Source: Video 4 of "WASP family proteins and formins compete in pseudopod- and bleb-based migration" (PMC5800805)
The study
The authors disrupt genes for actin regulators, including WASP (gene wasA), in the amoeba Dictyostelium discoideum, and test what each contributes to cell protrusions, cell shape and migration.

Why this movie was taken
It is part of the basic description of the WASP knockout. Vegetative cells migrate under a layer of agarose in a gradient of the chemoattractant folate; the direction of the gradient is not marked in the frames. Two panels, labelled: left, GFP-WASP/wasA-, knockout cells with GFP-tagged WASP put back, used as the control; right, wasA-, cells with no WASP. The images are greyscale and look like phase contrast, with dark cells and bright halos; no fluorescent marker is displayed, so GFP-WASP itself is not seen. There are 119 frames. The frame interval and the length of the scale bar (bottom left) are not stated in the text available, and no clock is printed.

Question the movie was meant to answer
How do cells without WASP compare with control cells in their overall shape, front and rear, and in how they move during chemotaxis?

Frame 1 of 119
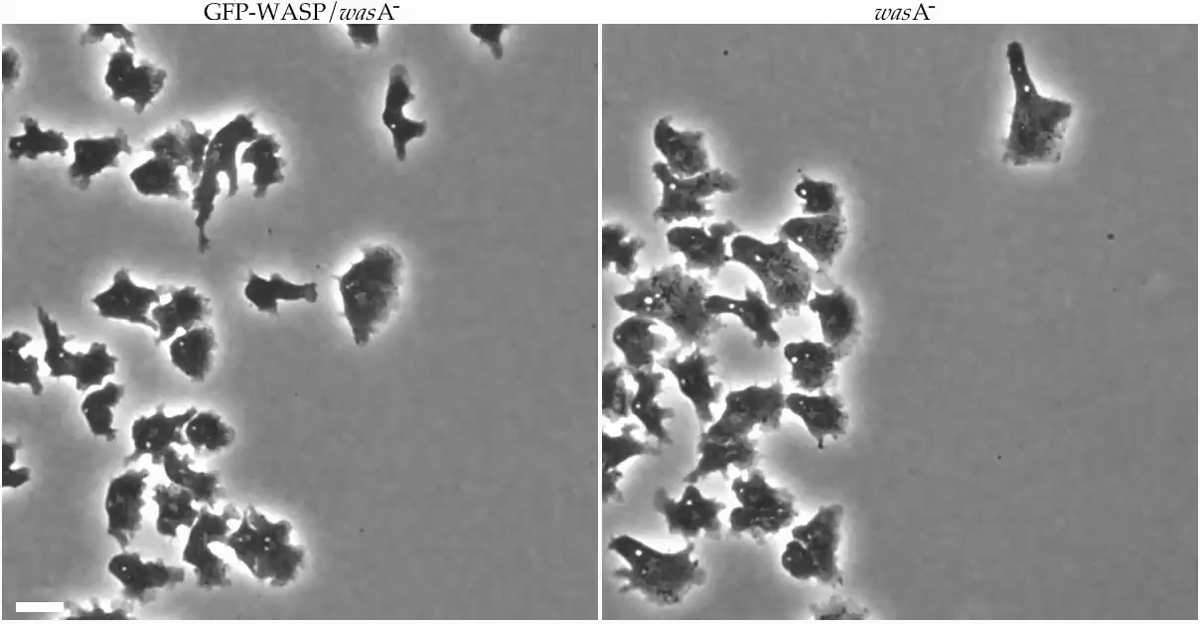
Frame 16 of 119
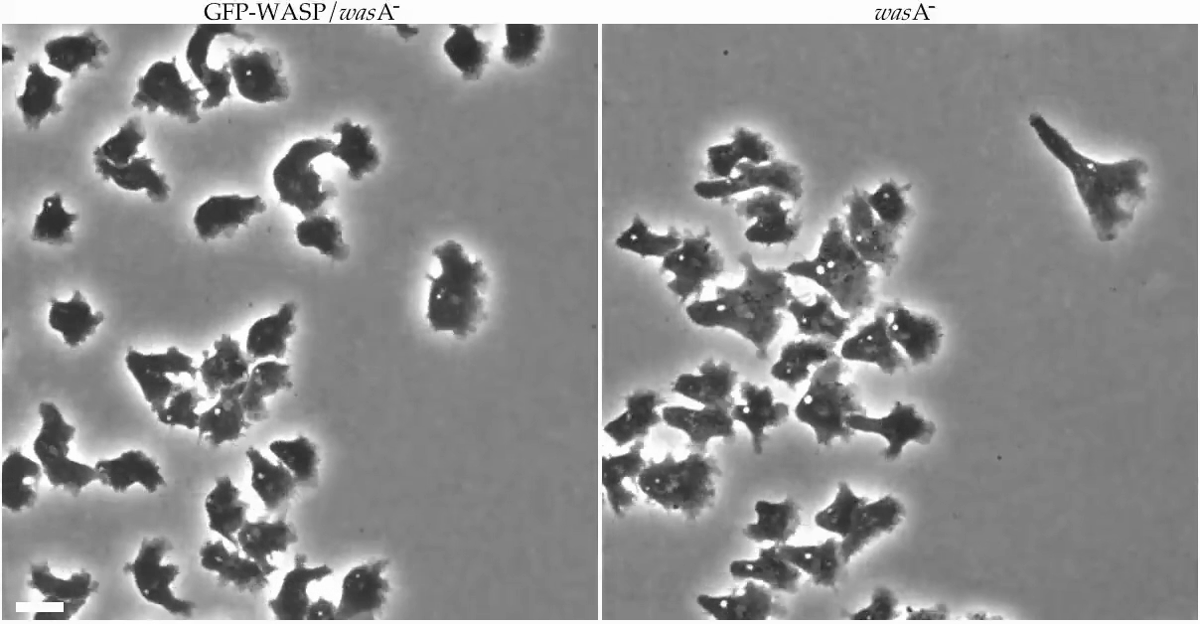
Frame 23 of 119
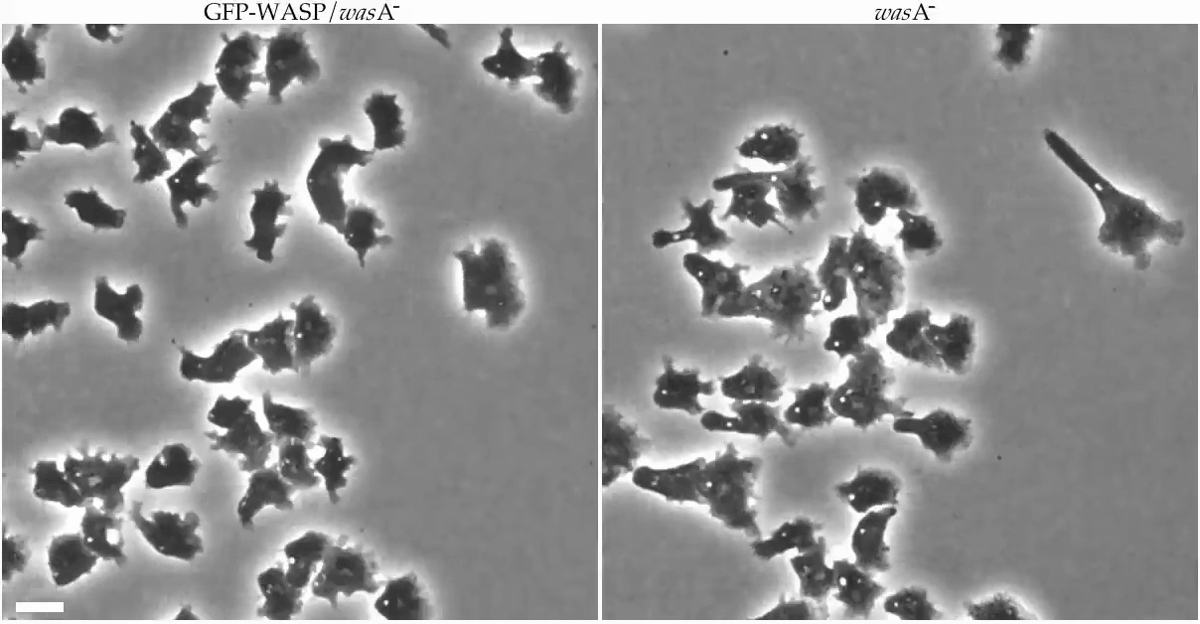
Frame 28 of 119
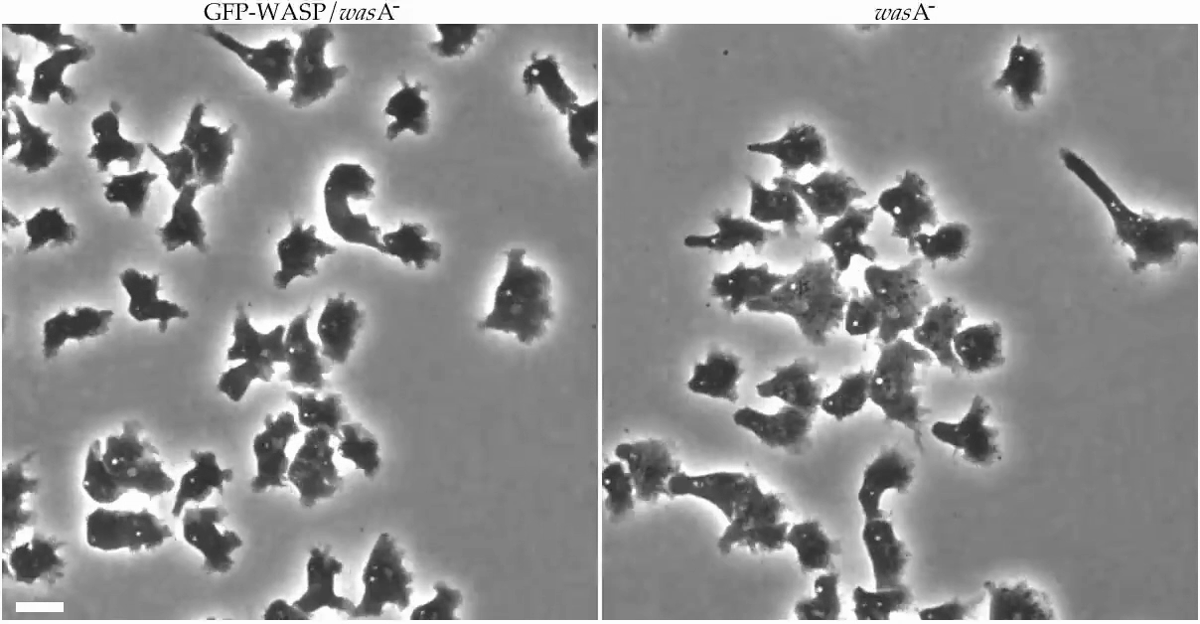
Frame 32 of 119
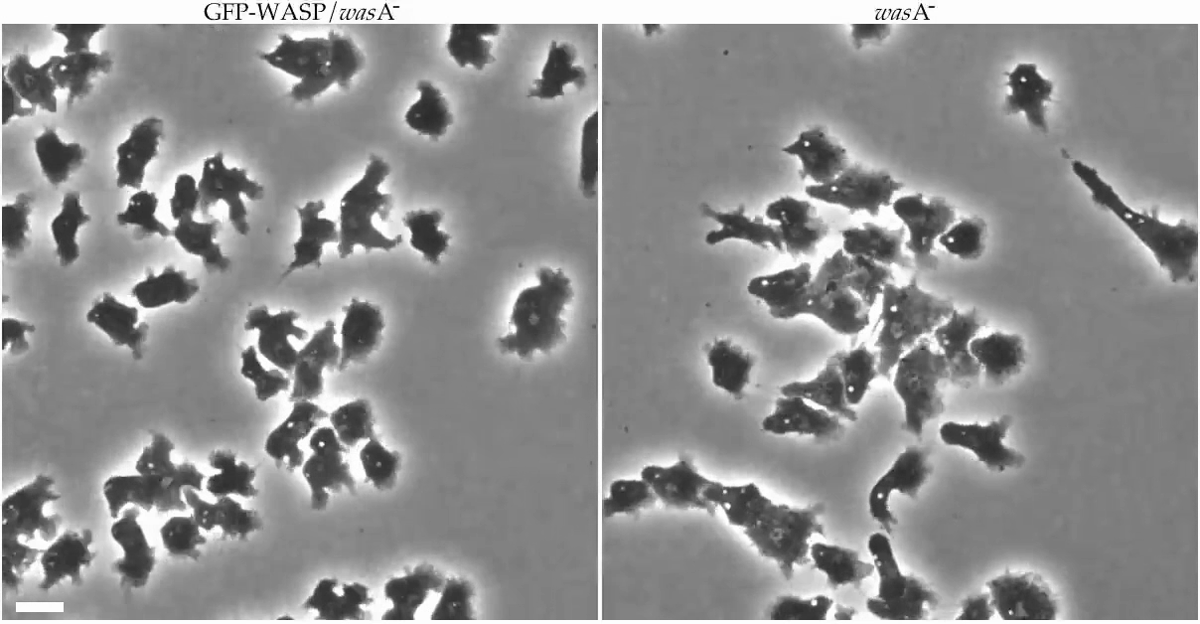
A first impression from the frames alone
Two kinds of rear: a travelling, near-constant-width club mainly in WASP-null cells, and a tip-anchored thread in both strains. The leader's stalk is smooth, dark, round-ended and roughly even in width, and its tip moves forward at nearly body speed, so its length hardly changes. The threads instead thin to a point while the tip stays put, and then give way. A stuck tail should narrow toward its anchor, so the gliding club looks like a stable uropod-like compartment rather than a stuck rear. The club outline also lacks the fine spikes that cover the rest of the cell. Inference: losing WASP may create or stabilise a separate rear domain, for example through misplaced protrusive signalling or cortex, and this would be a different defect from weak detachment.

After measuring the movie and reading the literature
Club-shaped tails in WASP-less amoebae: known exaggerated rears
Amoebae lacking WASP more often drag a long blunt rear than rescued cells do, as the authors already report; the idea that sliding clubs and stuck threads are two separate kinds of rear was not supported, because two clubs followed closely were attached for part of the time.

Two limits come first. Nothing in this phase-contrast movie reports adhesion, Rac, actin or myosin, so the cause of the clubs is untested. My test for two classes of rear found one, but a simulation shows it would often miss two.

What is seen is a difference in rear shape. A rear shaft of at least 36 px appeared in 31 of 86 null tracks and 11 of 105 control tracks, in the same direction at four outline thresholds. These are track segments from one field per strain, some are touching cells, and two cruder counts differed less. Controls make such rears too, only less often.

The claim of two kinds of rear is not supported. Its showcase leader does not keep its length: the rear grows from 85 to 128 px over 24 frames, and the tip covers about 0.7 of body displacement. From frame 29 a pale fragment stays where the stalk ended while the stalk withdraws. In a second null cell the blunt tip moves 2 px over frames 66-72, then about 48 px by frame 80, without becoming pointed. So 2 of 2 clubs I followed by hand were attached for part of the time. Long tapered rears also travel (25 of 30 tracks), and blunt ones can be anchored (8 of 50). For the first reader: 28 of 31 blunt null rears travel at some time, and tapered rears were anchored more often at two of four thresholds, though not significantly.

The plainest account is the published one, a bulky rear that retracts poorly. The authors title this movie 'Exaggerated tails at the rears of wasA- cells', describe inefficient retraction, show loss of tail myosin in Fig. S2F and picture a smooth club on a wasp- cell in Fig. 5E. The proposed mechanism is close to the group's 2019 paper: active Rac, SCAR/WAVE and persistent F-actin at an enlarged wasA- rear (PMC6926487). That this explains these clubs is my inference, and Fig. 5E counts against it in part: that club has only a thin actin rim and some myosin. Retraction fibres with stationary vesicles are known in Dictyostelium under agar (PMC12887596), and a control cell here draws a thread, so threads need not reflect WASP.

What is left as new is small: one blunt rear that was pinned and then slid, and one club that left a piece behind. Imaging adhesion and active Rac in such cells would test it.

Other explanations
1) Two distinct rear types, the club being a stable compartment distinct from weak detachment (first reader). For: 28/31 blunt null tracks travel; tapered rears trend to more anchoring at two of four thresholds; low-power test cannot exclude it. Against: 2 of 2 clubs followed by hand were attached for part of the time; tapered rears travel too (25 of 30, both strains). About 0.15.

2) Pure weak detachment, with no altered rear domain. For: pauses, a torn fragment, and Figs 1D and 4D slower speed. Against: residue and thread also in control (Video 1); published Rac and SCAR/WAVE at the rear. No adhesion readout. About 0.1.

3) Cell size, multinucleation or stretching by neighbours. For: the leader is large (about 3400 px vs null median 1694), the strain has a cytokinesis defect. Against: difference persists below 2200 px (14.4 vs 22.9 px). About 0.1; may explain the leader's extreme length.

4) Outline or touching-cell artefact: affects individual tracks, but the strain order holds at four thresholds.

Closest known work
PMC6926487 (opened, passages by search words; same group) is nearest: wasA- cells carry an enlarged rear with active Rac, SCAR/WAVE and persistent F-actin, corrected by WASP but not by CRIB mutants. Same: a rear domain from misplaced protrusive signalling. Differs: fluorescence; no club/thread tip kinematics in the passages read.

PMC5800805 (source, opened): exaggerated tails, poor retraction, myosin loss, and a pictured club.

PMC12887596 (opened): retraction fibres with stationary vesicles in under-agar folate chemotaxis in WASP-containing cells; resembles the threads and residues. 

Clathrin-null papers (Damer & O'Halloran 2000; Wessels 2000) known only through the source's citation.

Left as new: only the time course (pinned then sliding blunt rear, 1 cell; fragment left at a club foot, 1 cell).

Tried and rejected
First shaft detector returned nothing. The top-hat detector mixed pseudopods and crowded cells with rears and gave only 5.1 vs 6.2 per 1e5 px; replaced by a direction-of-travel rear. The per-object count does not know front from back and was weak at threshold 120. Cluster and taper-speed tests were negative, but a power simulation shows the cluster test is weak, so I no longer rest the case on it. Blunt vs tapered anchoring gave mixed directions. Geodesic widths are disturbed where vacuoles cut the mask; the leader touches the image edge after about frame 24. Video 2 ratios are one cell per strain.

